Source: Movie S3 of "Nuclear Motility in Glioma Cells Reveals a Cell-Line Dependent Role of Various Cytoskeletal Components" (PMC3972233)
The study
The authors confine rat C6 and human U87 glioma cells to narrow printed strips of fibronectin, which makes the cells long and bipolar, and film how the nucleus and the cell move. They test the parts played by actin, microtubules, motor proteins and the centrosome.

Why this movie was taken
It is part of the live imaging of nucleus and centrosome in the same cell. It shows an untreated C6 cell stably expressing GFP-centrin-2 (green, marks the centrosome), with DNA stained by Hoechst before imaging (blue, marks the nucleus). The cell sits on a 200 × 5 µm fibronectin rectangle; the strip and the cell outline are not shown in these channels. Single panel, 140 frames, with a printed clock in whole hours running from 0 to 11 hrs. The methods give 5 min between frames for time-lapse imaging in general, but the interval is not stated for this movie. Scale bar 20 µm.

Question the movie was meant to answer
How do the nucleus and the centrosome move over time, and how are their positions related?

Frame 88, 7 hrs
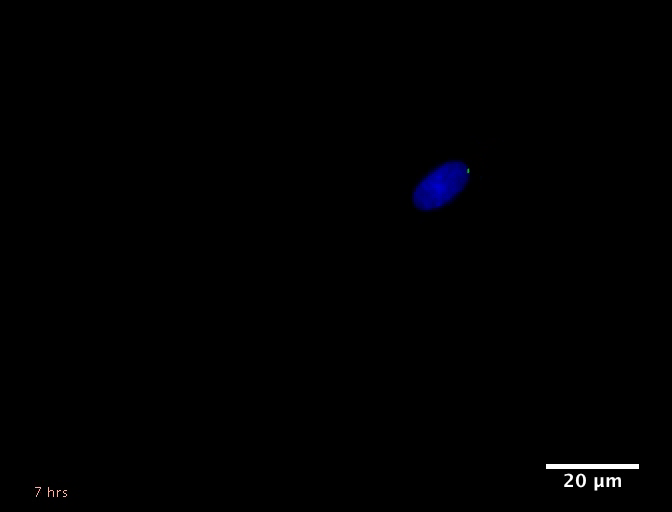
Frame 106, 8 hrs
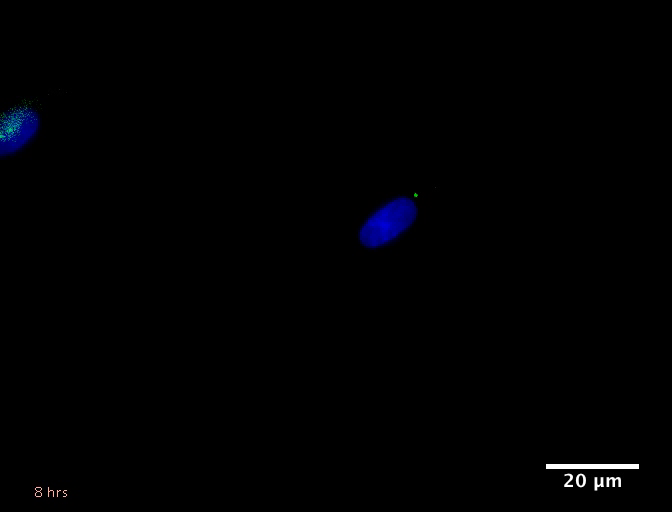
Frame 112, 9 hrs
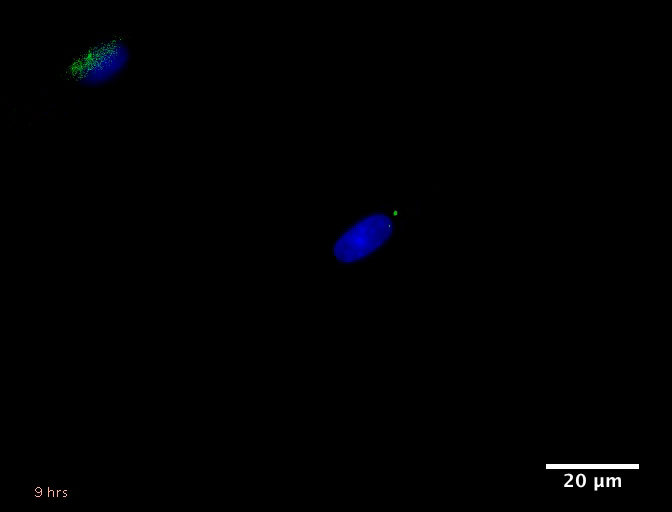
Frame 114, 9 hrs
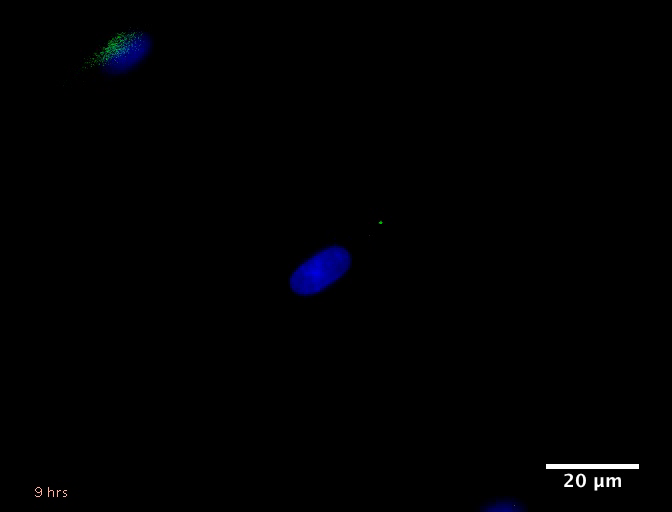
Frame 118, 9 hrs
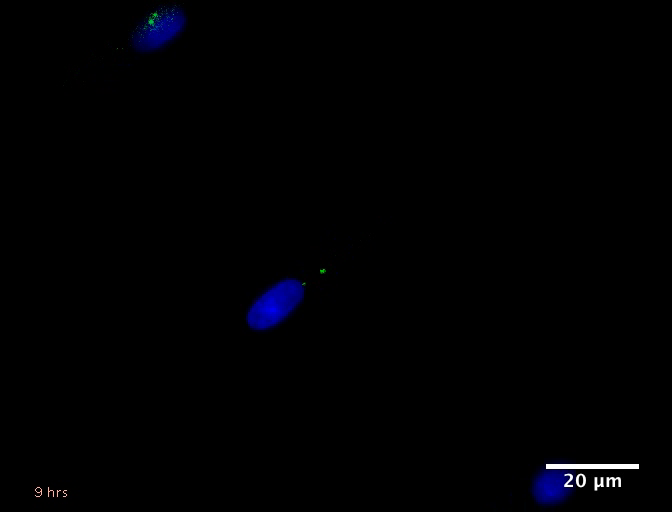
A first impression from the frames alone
A long near-stall with the centrosome held back ends in the fastest nuclear steps. The nucleus creeps only about 14 µm in roughly 100 min (frames 92-112), then advances about 11-12 µm in two frames, while the centrosome stays far behind and separation exceeds 16 µm. On the outward run the nucleus crossed much the same stretch in a few frames, so a fixed sticky patch on the strip is a poor explanation. Slow loading followed by sudden release looks like stick-slip: a rearward tether or adhesion that fails, letting actomyosin or motors ahead drive the nucleus. Which element fails is a guess.

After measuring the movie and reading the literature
Slow nuclear creep ends in quick surge
Once, in one glioma cell on a narrow strip, the nucleus crept for about 100 minutes and then moved about 12 micrometres in ten minutes with its centrosome trailing; the motion is real, but its size is ordinary and its cause cannot be tested in this movie.

The tests that would settle the cause cannot be run here: the movie shows no cell outline, motors, microtubules or adhesions, and a high-gain view gave no usable outline. What follows is one event in one cell.

On its return trip the nucleus crept 14.1 µm in 100 minutes (frames 92-112), then moved 11.6 µm in two frames. Five minutes per frame is confirmed by the clock, and a neighbouring nucleus moved smoothly the other way, so the stage did not jump. The centrosome, usually about 6.5 µm from the nuclear centre, was 16.6 µm behind at frame 114 and 8.3 µm behind by frame 119. The kinetics are real.

Several measurements go against stick-slip. The centrosome was not held in place: it crept 11.6 µm during the stall. The nucleus did not slip and stop, but ran another 31 µm. Of two large surges in this cell, only one followed a stall, and the other was as large over two frames and faster over 15 minutes. Some measurements favour a release: separation drifted from 6.2 to 9.6 µm beforehand, and onset took only about three frames. The stall zone was crossed quickly outbound, so a simple sticky patch is unlikely.

I favour a shift in the balance of pulls on the nucleus, with the centrosome following on a flexible link, at 0.45. This is inferred from the paper: C6 nuclear movement needs dynein and not active myosin II, cell edges stay nearly fixed in the two control C6 traces shown, and one blebbistatin-treated nucleus goes from plateau to fast run. The paper's model explains reversals, not this mid-route surge. Tail detachment is the main rival, at 0.3: on one C6 strip in Movie S1 the tail vanished and the body jumped 18 µm in a frame, though without a prior stall. Neither of two other movies showed a convincing repeat, but that search was weak.

The source paper plots the slow phase. Fig 4B, aligned by its turning points, ends near frame 110, just before the surge. It reports a median top speed of 72 µm/h for C6 nuclei with the centrosome behind; the fastest step here is 77 µm/h unsmoothed. What is left as new is an abrupt onset, seen once. A second centrin spot seen in 13 of 13 frames from 112 to 124 also appears in roughly 20 earlier frames, so link stretching is weakly supported. Faster imaging with a cell outline and microtubules would decide.

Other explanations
(a) Tail detachment carries the cell body forward, 0.3. FOR: seen once in C6 on these strips: S1 strip 2, tail signal lost over frames 107-109 and body from 105 to 87 µm between 109 and 110. AGAINST: that body was already moving about 3 µm/frame; control C6 edges are nearly static in 2 of 2 plotted cells. The decisive test, a cell outline in S3, cannot be run: high-gain green gives no usable outline.
(b) Stick-slip from failure of a rear tether or nuclear adhesion (first reader), 0.15. FOR: separation drifts from 6.2 to 9.6 µm before the surge; rapid onset. AGAINST: separation fell to 8.7 at frame 112, the centrosome was not anchored, the nucleus ran on, and the other surge had no loading phase. Actomyosin as driver is weakened by the paper's blebbistatin result. The required test, cutting or imaging the link at 10-30 s, cannot be run.
(c) Fixed sticky patch, 0.07. AGAINST: the stall zone was crossed fast outbound; a direction-dependent or newly formed patch remains possible.
(d) Stage drift, missing frame or tracking error, 0.03. AGAINST: regular clock, smooth neighbour moving the other way.

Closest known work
Nearest: PMC3972233 (source, opened). Same cell; centrosome lag, faster nucleus with centrosome behind, flexible coupling, and the slow phase plotted. Left as new: only the abrupt onset after the plotted window and the movie-maximum separation, in one event.
PMC11062138 (opened, keyword passages): review of 1D lanes with stick-slip clutch models and oscillating rear edges; concerns cell edges and adhesion, not nucleus-centrosome separation.
PMC6941913 (Hennig 2020, stick-slip adhesion on 1D lines): tried, not available; known only as cited in the review.
PMC7490296 and PMC8356022 (search abstracts only): saltatory cell-body steps in neurons; rapid dynein-1-dependent nuclear translocations in photoreceptors.

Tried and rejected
Stage jump or dropped frame. Cell outline from high-gain green (unusable). Fixed patch. Automatic stall-surge search in S1: hits not counted, and the search was not validated on a known stall-surge in phase contrast, so its negative carries little weight; it also misses slower plateau-to-run changes. The S1 strip 2 jump was found by eye and then measured; it had no prior stall. S4 centrosome dot is hand-tracked with large steps and was not used for step sizes. Hennig 2020 could not be opened.

